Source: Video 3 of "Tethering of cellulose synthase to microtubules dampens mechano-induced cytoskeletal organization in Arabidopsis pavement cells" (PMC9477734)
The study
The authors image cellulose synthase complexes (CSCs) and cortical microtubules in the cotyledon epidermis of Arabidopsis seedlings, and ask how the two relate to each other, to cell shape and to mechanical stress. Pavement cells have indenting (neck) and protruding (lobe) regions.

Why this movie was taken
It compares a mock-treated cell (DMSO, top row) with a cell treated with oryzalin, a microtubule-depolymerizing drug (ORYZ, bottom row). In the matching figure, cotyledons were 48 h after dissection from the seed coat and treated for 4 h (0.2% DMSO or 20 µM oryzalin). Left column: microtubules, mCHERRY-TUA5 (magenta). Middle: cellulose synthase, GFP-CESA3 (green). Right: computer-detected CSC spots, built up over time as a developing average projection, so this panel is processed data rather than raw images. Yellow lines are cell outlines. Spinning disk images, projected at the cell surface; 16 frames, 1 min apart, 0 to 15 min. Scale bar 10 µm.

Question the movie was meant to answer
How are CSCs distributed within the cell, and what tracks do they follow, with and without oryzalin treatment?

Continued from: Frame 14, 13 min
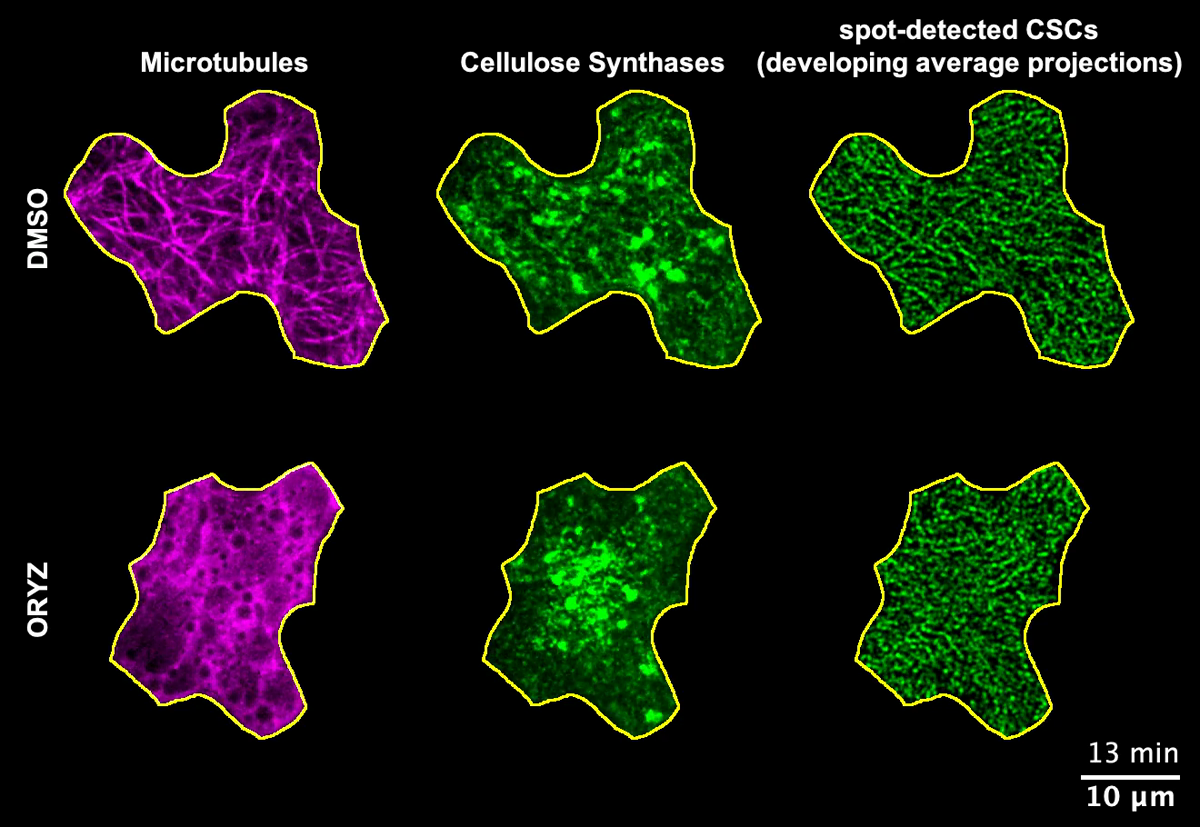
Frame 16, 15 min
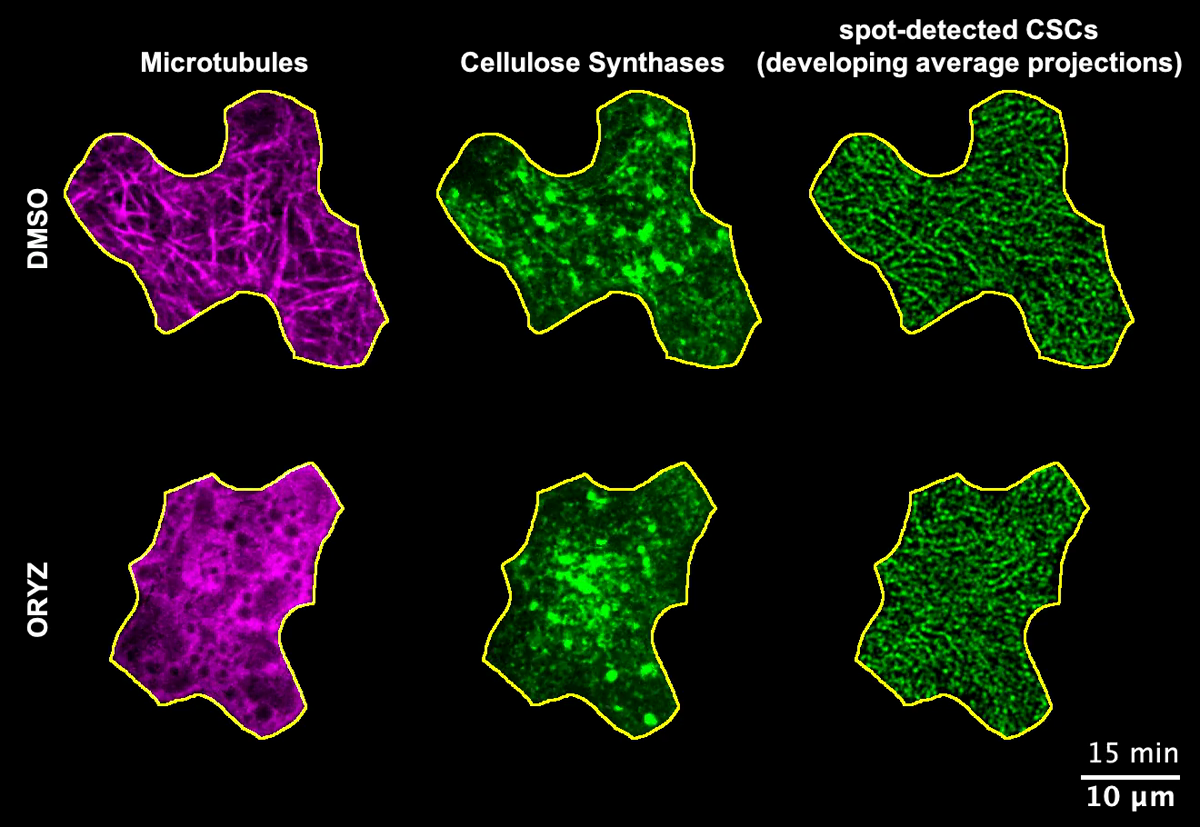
CSCs finish the movie with ordered paths in both cells, and the accumulated lines barely change in these last minutes. In the mock-treated cell they form long files through the left-hand body. In the oryzalin-treated cell they form shorter, more broken rows, although no filaments reappeared at any time point. CSCs occupy necks and lobes in both, so an intact array seems unnecessary for keeping them at the membrane or for some directed movement. It may still help keep paths long and coherent. The wall or nascent cellulose could steer the rest, but one cell per treatment cannot settle this.

The mock cell again builds thick TUA5 bundles across the lower lobe's base, as at 3 to 5 min; these had faded by 11 to 12 min, whereas bundles at the neck itself stayed prominent throughout. The neck is therefore probably a lasting site of bundling from which the lobe's base is repeatedly refilled. In other cotyledon pavement cells, parallel bundles mark necks, where models predict high wall tension (PMC3985187).

In the treated cell, tubulin haze partly refills the lower left lobe, so the vacuole probably withdrew. Its large CESA3 bodies, probably Golgi, spread outward again.

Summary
Cellulose synthase complexes (CSCs) spin cellulose into the outer wall. In other Arabidopsis tissues, polymerization pushes them through the membrane at a few hundred nanometres per minute, while CSI1/POM2 links them to microtubules that steer them. The mock-treated cell kept a dense TUA5 array that rearranged within minutes: a neck stayed bundled throughout, while thick bundles at the adjoining lobe's base stood out at 3 to 5 min, faded by 11 to 12 min and returned by 15 min. The oryzalin-treated cell showed only tubulin haze around round compartments, with no clear filaments in any frame. At 0 min, detected CSCs occupied necks and lobes of both cells at about one per square micrometre. By 3 min many detections had merged into dashes about a micrometre long, though chance overlap would make them nearly as long. Alignment then rose clearly above chance in both cells by 7 min, giving long files in the mock cell and shorter, broken rows in the treated cell; from 11 to 15 min these patterns barely changed. Large CESA3 bodies, probably Golgi, moved by micrometres in both cells but stayed mostly central after oryzalin.

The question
The movie answers this partly. CSCs are spread across necks and lobes with and without oryzalin. The accumulating projections cannot be read as density directly, but what each minute adds stays near one detection per square micrometre in both cells. CSC paths are locally ordered in both: long files in the mock cell's left-hand body and shorter rows around the treated cell's central CESA3 cluster (7 to 15 min). Alignment exceeds chance overlap in both and is stronger in the mock cell. Late detections fall on early paths slightly more often than expected, and in the treated cell early and late rows share directions. Directed movement therefore probably does not require an intact array, though microtubules may keep paths longer and straighter. In other Arabidopsis work CSCs still moved at about 400 nm/min after the same oryzalin dose removed all microtubules (PMC6161165). The movie does not identify the alternative guide, measure stress or give each complex's speed, and it shows one cell per treatment.

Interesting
First, large CESA3 bodies stay mostly central after oryzalin, while detected CSCs remain spread out. CSC distribution may not simply mirror Golgi position, or complexes may outlast delivery. I am moderately sure of the clustering, less of its cause, since cells may differ before treatment. Test: image a Golgi marker before and after oryzalin, and measure CSC insertion after photobleaching.

Second, CSC files in the mock cell barely shift while bundles rearrange (11 to 15 min). Complexes may follow existing cellulose or earlier tracks, but averaging favours old positions, so confidence is low. Test: compare short-window CSC tracks with simultaneous microtubule positions, with and without CSI1.

Third, one neck stays bundled while the adjoining lobe's base loses and regains thick bundles, so the neck may favour bundling through stress or geometry. One neck gives low confidence. Test: score bundling over hours in many necks, and after ablation or in *katanin* mutants.

